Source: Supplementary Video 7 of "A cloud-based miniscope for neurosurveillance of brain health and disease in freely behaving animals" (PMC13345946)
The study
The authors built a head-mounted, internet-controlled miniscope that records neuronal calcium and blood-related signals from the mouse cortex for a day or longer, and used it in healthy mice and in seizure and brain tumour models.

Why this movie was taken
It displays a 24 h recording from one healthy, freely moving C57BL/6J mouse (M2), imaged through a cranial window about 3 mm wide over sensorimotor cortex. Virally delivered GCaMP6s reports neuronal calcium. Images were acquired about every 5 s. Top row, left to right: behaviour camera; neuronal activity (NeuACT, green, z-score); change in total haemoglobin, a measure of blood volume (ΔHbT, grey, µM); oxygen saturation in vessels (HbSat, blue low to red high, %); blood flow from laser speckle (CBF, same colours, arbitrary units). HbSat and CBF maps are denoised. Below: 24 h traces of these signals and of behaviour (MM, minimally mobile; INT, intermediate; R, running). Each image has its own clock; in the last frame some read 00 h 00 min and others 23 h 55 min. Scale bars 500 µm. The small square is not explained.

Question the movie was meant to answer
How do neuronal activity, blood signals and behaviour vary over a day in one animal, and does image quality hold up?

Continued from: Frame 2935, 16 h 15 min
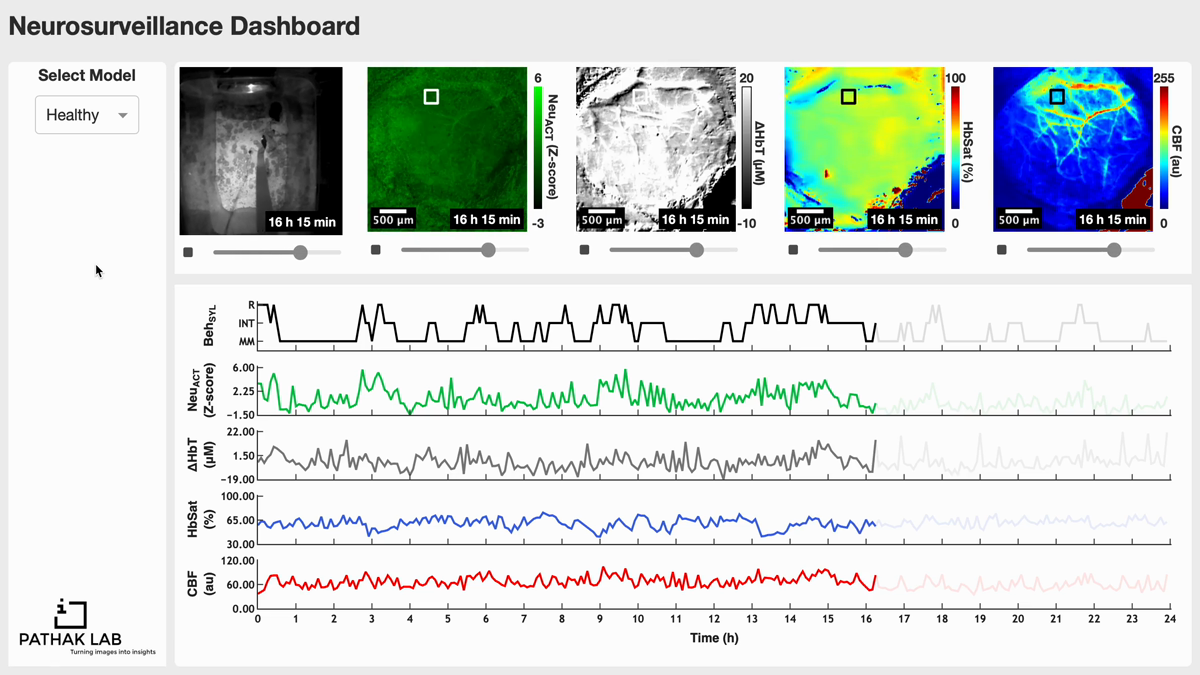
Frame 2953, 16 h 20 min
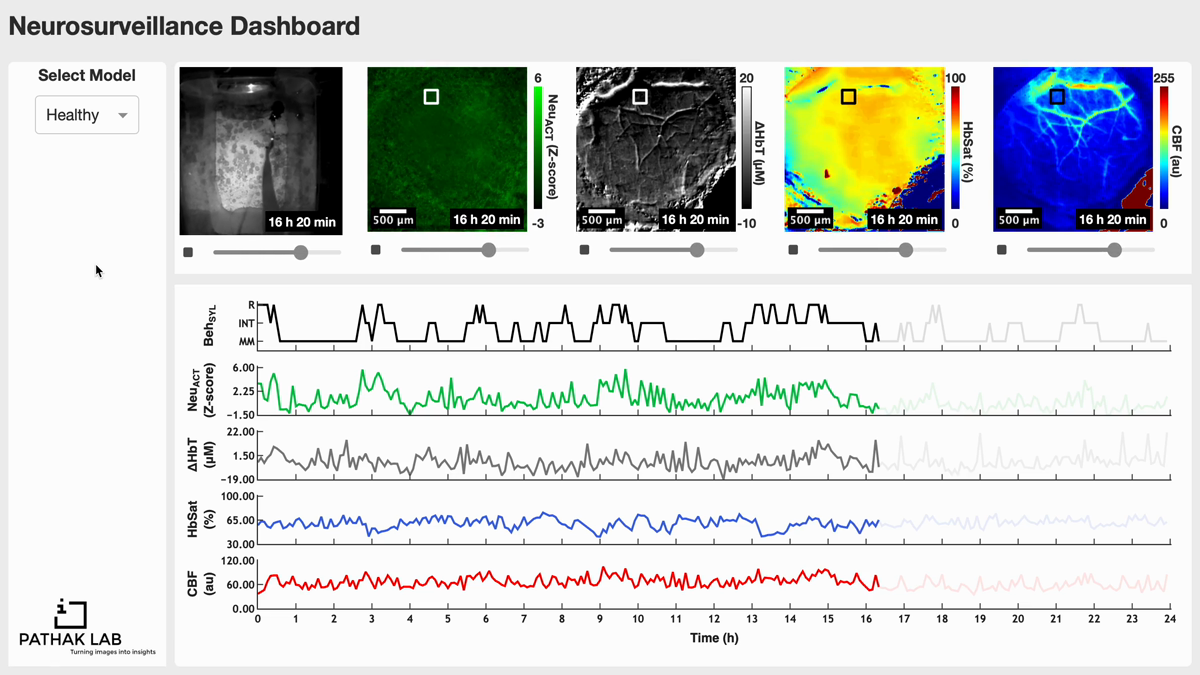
The cortex gives up its extra blood within five minutes, as the mouse returns from intermediate movement to minimally mobile. Haemoglobin falls well below baseline in the tissue between vessels, leaving mainly the pial tree and marginal vessels raised, and flow slows in the large vessels and their branches. So complete a reversal fits a brief dilation tied to arousal or movement, with arterioles constricting again as that drive fades. The vessels keep their positions, so the surge and its loss are probably a true filling and emptying rather than a tissue shift.

Neurons quieten too: calcium dips although less absorbing blood should brighten GCaMP6s, so the fall is probably neuronal. Saturation rises modestly, from about 57% to the mid-60s on average and nearer 70% in the centre, despite slower flow, in the same direction as at 10 h. Consumption may have dropped further than delivery, or deoxygenated venous blood may have drained; these maps cannot separate the two.

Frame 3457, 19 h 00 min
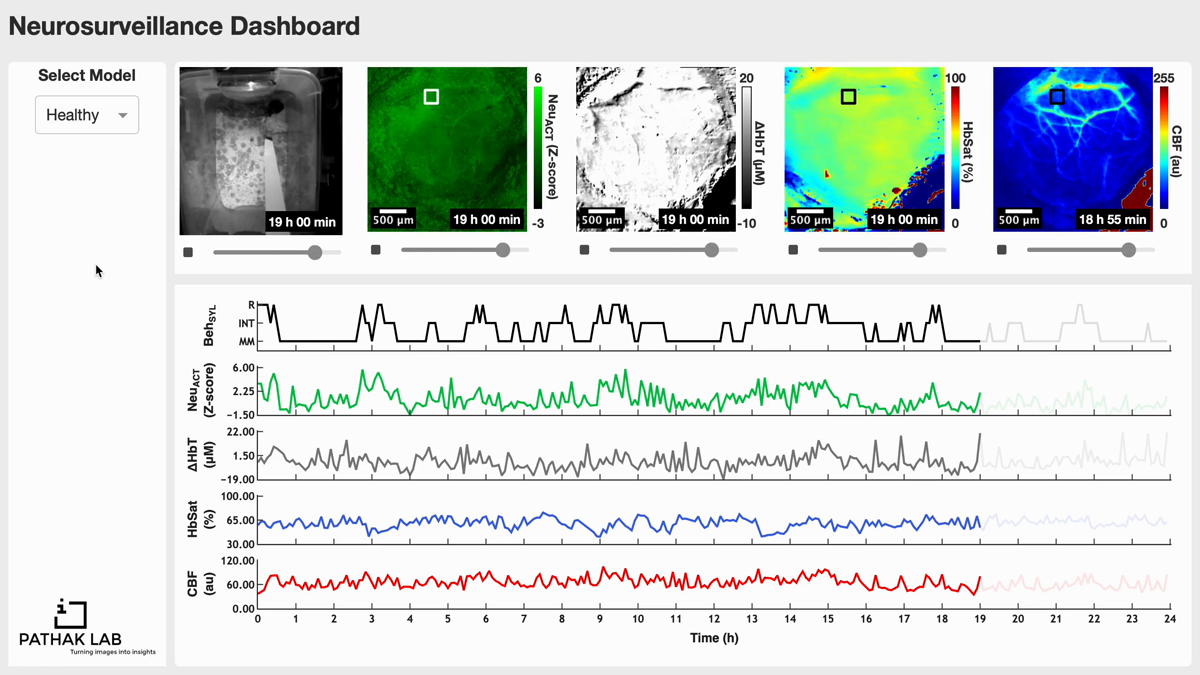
The cortex returns to short surges of blood supply, and these do not all meet the same demand. Blood volume spikes at 16 h 55 min as the mouse briefly reaches intermediate movement. At 17 h 35 min, as an active bout begins, calcium, flow and volume rise together and saturation is just above 70%, the classic pattern of delivery exceeding consumption. Running and the larger calcium peak come at 17 h 45 min, when volume and flow have already subsided, so this supply surge led the strongest neuronal response.

The mouse then rests for about an hour while calcium, volume and flow are low; flow is at its lowest so far by 18 h 50 min. Saturation swings between about 53% and 69% rather than drifting down, so slow flow does not steadily deplete oxygen.

At 19 h average haemoglobin jumps to its highest level so far and flow rises in the trace, although the mouse is scored minimally mobile. Calcium rises only moderately and saturation stays below 60%, so arousal, systemic dilation or added venous blood may contribute. Such recurrent surges, with the vessels still in place to within a few micrometres, look like physiology rather than movement.

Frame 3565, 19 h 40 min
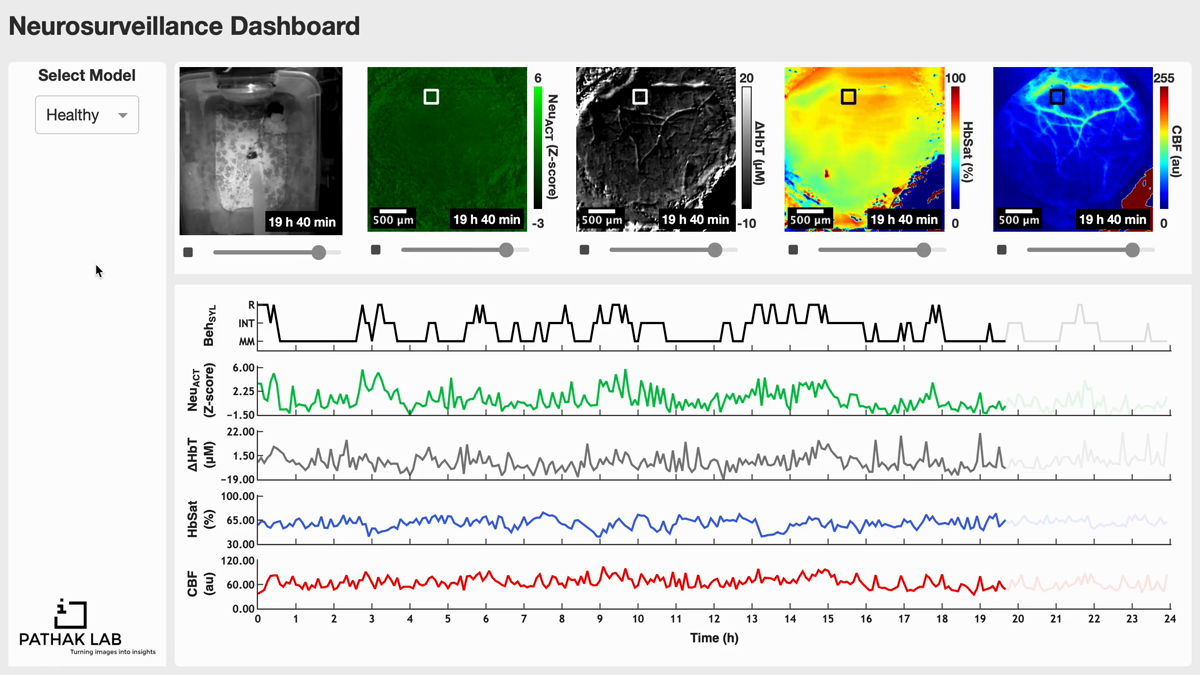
The cortex drains, briefly refills and drains again, while the mouse is almost entirely minimally mobile. By 19 h 10 min blood volume, flow and calcium have all dropped, and saturation rises above 65%. A brief spell of intermediate movement near 19 h 15 min brings no volume surge, so movement alone does not reliably dilate these vessels.

At 19 h 30 min, with the mouse scored minimally mobile again, the pial tree, its fine branches and surrounding tissue fill. Flow rises and neurons become modestly more active, despite the extra absorbing blood, yet saturation falls from about 75% to near 55%. By 19 h 40 min all four changes have largely reversed.

Marginal vessel edges stay similar through this second surge, so it is probably real filling rather than displacement. Volume and saturation moving oppositely is unlike classic hyperaemia; higher extraction, added venous blood or spectral crosstalk could explain it. Sleep-related or arousal drive is plausible, but sleep is unstaged.

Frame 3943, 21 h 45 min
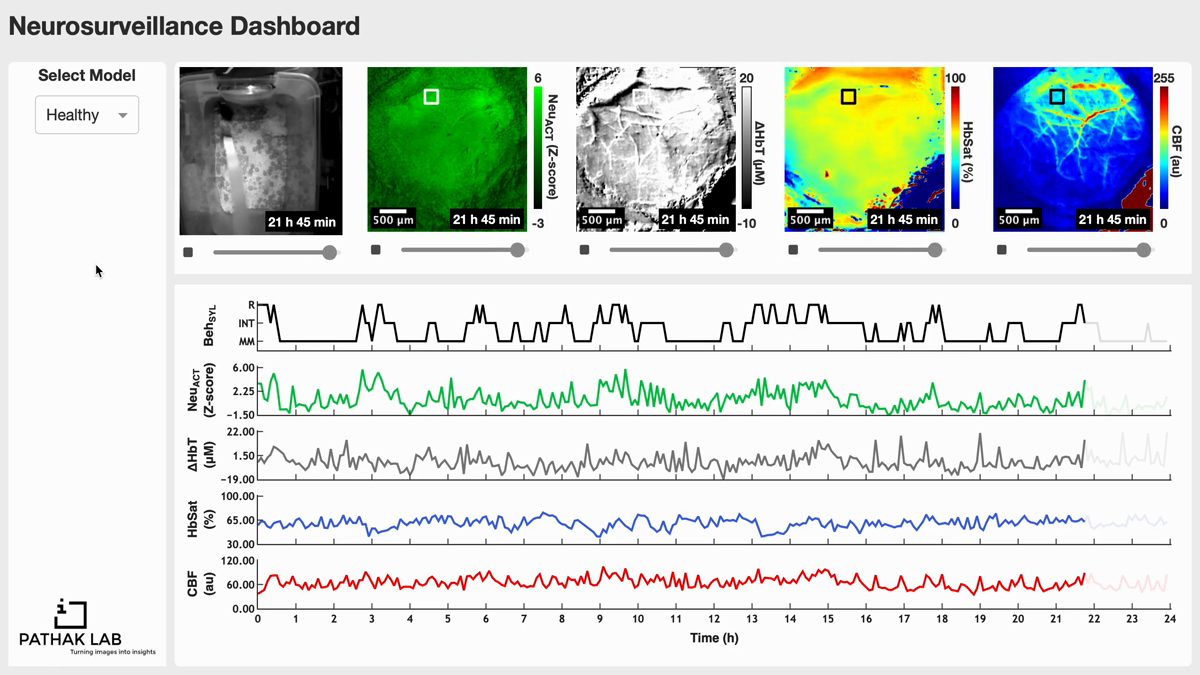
The cortex rests, then re-engages around a running bout, and neurons and blood supply surge together as the running ends. Near 20 h, during intermediate movement, population calcium rises modestly. Flow follows to about 80 units at 20 h 05 min and saturation climbs to 70% by 20 h 10 min, while blood volume stays low; faster flow thus seems to have met that demand without much surface filling. Neurons then fall quiet as the mouse becomes minimally mobile. Volume and saturation are somewhat higher again at 21 h, before movement resumes, and saturation is near 70% at 21 h 20 min with moderate calcium.

The mouse runs at 21 h 35–40 min without sustained calcium: it is back near baseline at 21 h 40 min. At 21 h 45 min, as running gives way to intermediate movement, calcium is high, blood fills the tissue between vessels, and flow rises through the pial tree and its fine branches, as expected from widespread arteriolar dilation driven by local firing plus arousal. Extra blood should dim GCaMP6s, so the neuronal rise is probably real. Saturation stays near 64%, perhaps because consumption rose with delivery. The marginal edges look altered where filled tissue is brightest, so they give little reason to suspect displacement.

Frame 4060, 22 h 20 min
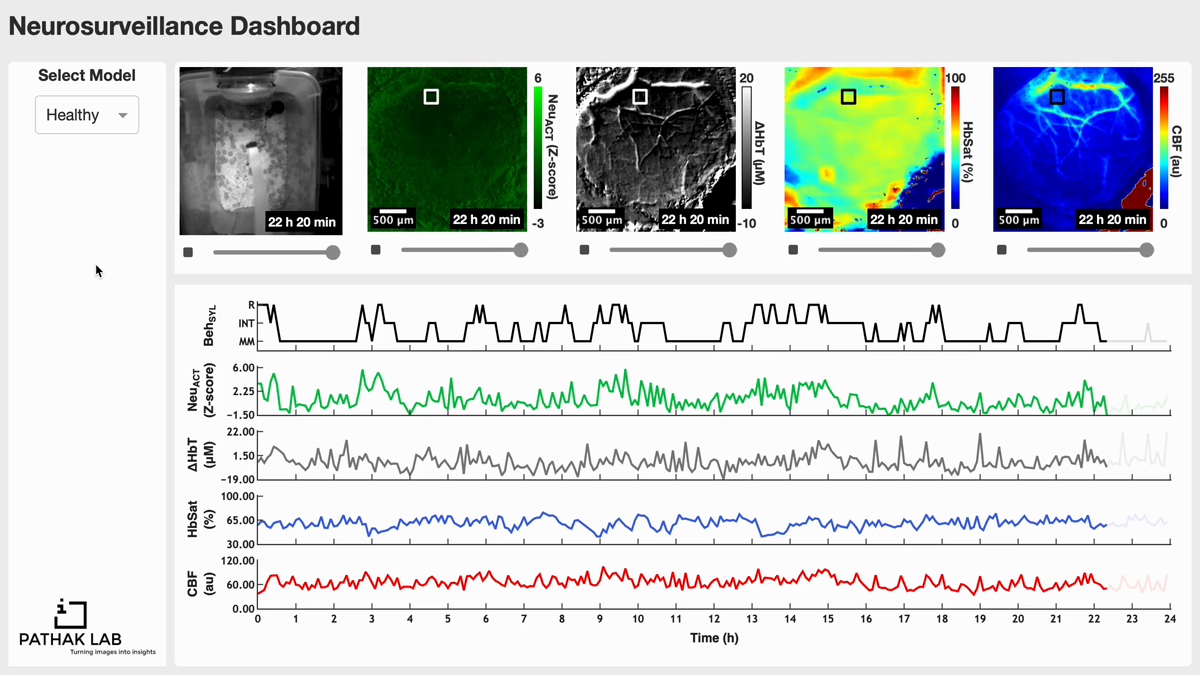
The cortex stands down after the running bout, but its vessels refill once before giving back their extra blood. Average volume has fallen below baseline by 21 h 50 min, then rises again at 21 h 55 min with intermediate movement: the pial tree, its fine branches and the surrounding tissue hold added blood, flow is fast, and calcium is lower than at 21 h 45 min but still raised. Saturation falls from about 70% to 54% across this second filling and only partly recovers by 22 h 10 min. Because flow was high as it fell, reduced delivery is unlikely; extraction, added venous blood or spectral error could explain it. By 22 h 05 min volume and calcium are near baseline and flow is declining, as expected if arterioles constrict when local firing and arousal fade.

At 22 h 15 min the minimally mobile mouse shows a broad calcium pulse, gone by 22 h 20 min, with little change in blood volume. Changing absorption therefore explains it poorly; a brief neuronal event is likelier, and any vascular response could have fallen between samples. Calcium and flow end low.

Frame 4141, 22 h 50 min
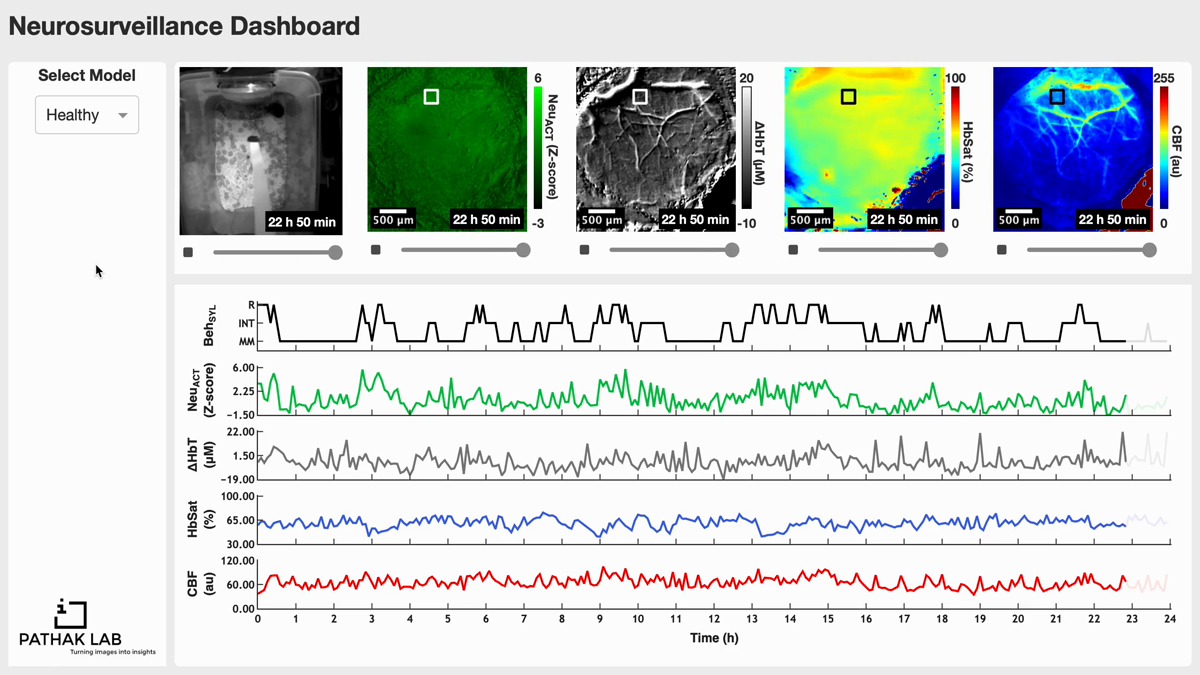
The cortex stays quiet for about 20 minutes, then takes on and sheds a large blood load within ten minutes, all while the mouse is scored minimally mobile. Until 22 h 40 min calcium, volume and flow stay low; saturation holds steady near 56–60%, so oxygen supply and use seem balanced at a low level.

At 22 h 45 min haemoglobin exceeds the display range almost everywhere, so tissue vessels as well as the pial tree have probably filled. Speckle flow independently rises through the tree and its fine branches, favouring arteriolar dilation, while calcium stays near baseline. Marginal vessel edges match before and after, and raw green reflectance (Supplementary Video 6) darkens by about 13% with almost no displacement, so the surge is probably real filling.

By 22 h 50 min volume has returned to its earlier level and flow partly subsided, yet calcium is higher than at 22 h 40 min. That rise is probably neuronal, while haemoglobin clearance may explain some brightening since the surge; on this sampling it follows the blood surge rather than leading it. Saturation stays just under 60%. A brief arousal or sleep-state transition is plausible, but sleep is unstaged.

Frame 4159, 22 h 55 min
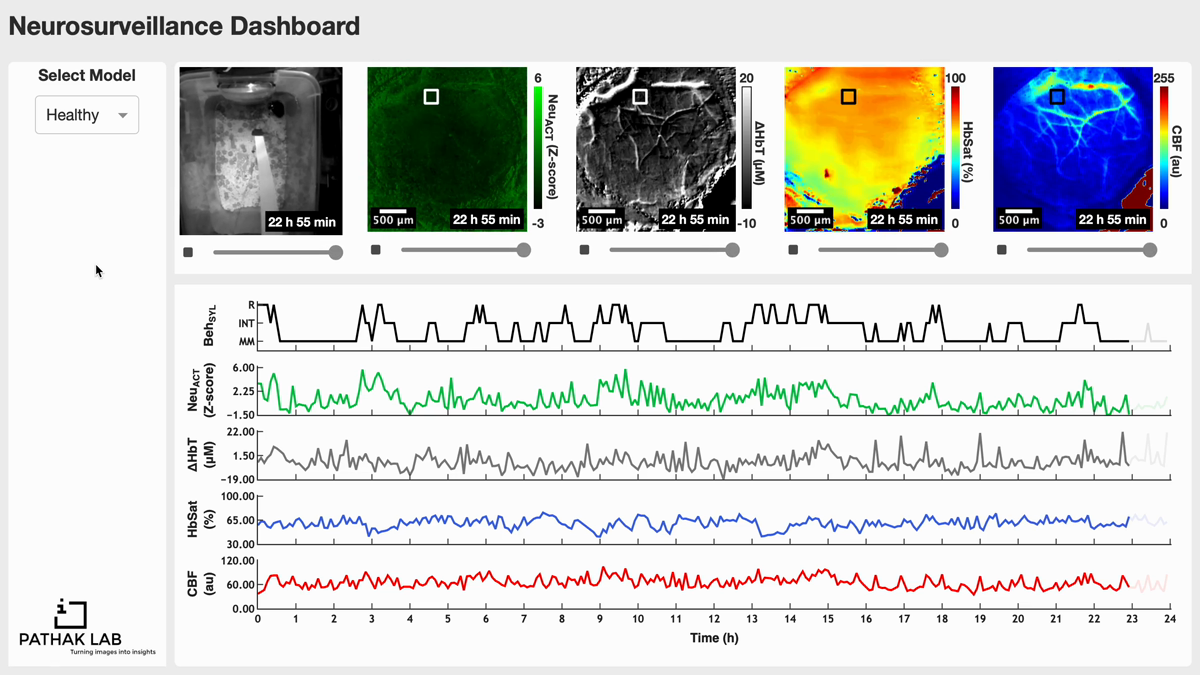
The cortex completes its wind-down within five minutes: neurons fall quiet and blood oxygenation rises while the mouse stays minimally mobile. Population calcium drops across the window, most deeply in the centre, and the trace nears its lowest values. Tissue blood volume falls slightly too. Less absorbing blood should brighten GCaMP6s, so the dimming is probably neuronal. The same reasoning strengthens the reading of the 22 h 50 min calcium rise as a brief neuronal event, since haemoglobin clearance alone would not have reversed while volume stayed low.

Flow slows in the large vessels and the pial tree thins, as expected if arterioles constrict when local firing or arousal fades. Saturation nevertheless climbs from about 60% to above 70% across most of the window, repeating the pattern at 10 h and 16 h 20 min. Oxygen consumption has probably fallen further than delivery, although loss of venous blood or spectral error could contribute. Marginal vessel edges hold steady, so displacement is an unlikely cause.

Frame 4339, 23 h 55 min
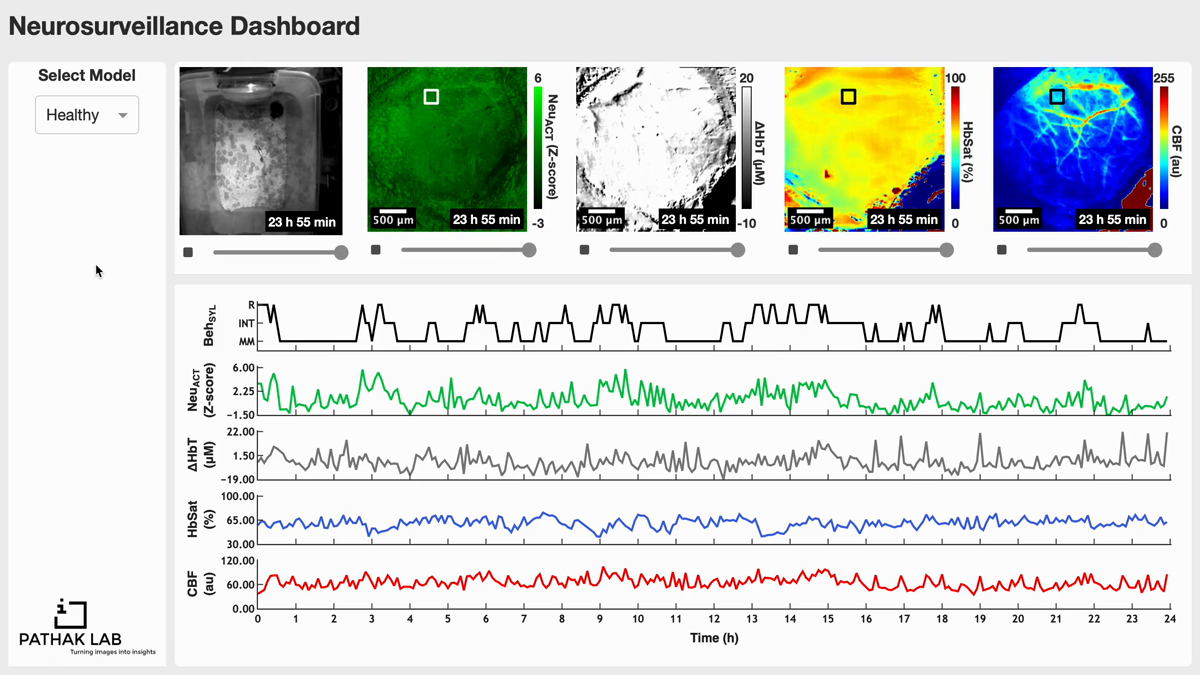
The cortex ends the day with two blood surges, separated by a quiet spell. Near 23 h 25 min, during brief intermediate movement, haemoglobin exceeds the display range almost everywhere and flow rises, while calcium is uneven and near baseline. Saturation is near 70% just before this surge and about 60% as the blood arrives, so a surplus of oxygen is not evident; added venous blood or spectral crosstalk could offset arousal-linked dilation. By 23 h 35 min volume and flow have collapsed and saturation is in the high 50s with quiet neurons.

At 23 h 55 min the tissue fills again although the mouse is minimally mobile. Population calcium rises broadly despite the extra absorbing blood, so it is probably neuronal, and flow is fast through the pial tree and fine branches. Saturation stays in the low 60s, perhaps because consumption rose too. The first surge came with almost no calcium change and the second with a clear rise, so similar filling can have different drives.

Raw green reflectance (Supplementary Video 6) darkens by 13–14% at both times with only a few micrometres of movement, favouring true filling; edges look reversed mainly because the tissue exceeds the display range. Fine branches remain resolved after a day.

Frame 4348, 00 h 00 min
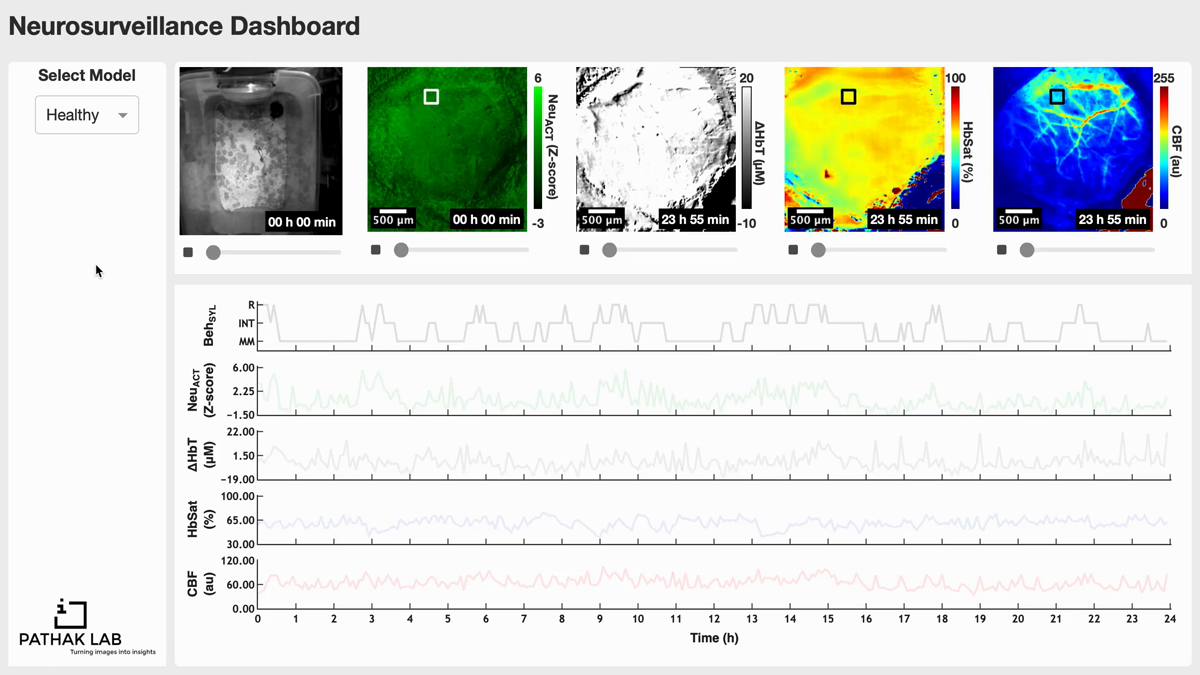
The cortex shows no new physiology here: the playback has returned to its start, while the neuronal, blood volume, saturation and flow maps are still those of 23 h 55 min. The mixed clocks and faded traces therefore do not mean that neurons fell silent or that vessels emptied.

The complete day does show how this one cortex shifts its balance. Calcium and flow rise together from minimal mobility to running, consistent with locomotion, arousal and local firing together driving supply, and both are highest on average between 8 and 16 h, when the mouse is most active. Saturation follows none of the other signals: two of its three deep falls come after running began, but the one near 9 h precedes both running and the calcium rise, so demand outrunning supply is not a general explanation and spectral error remains possible. Brief blood volume surges occur at rest through the whole day; those after 16 h are mostly the tallest, and often come with little firing, which suggests arousal-, sleep-related or systemic dilation. One day in one mouse cannot show whether this pattern is circadian.

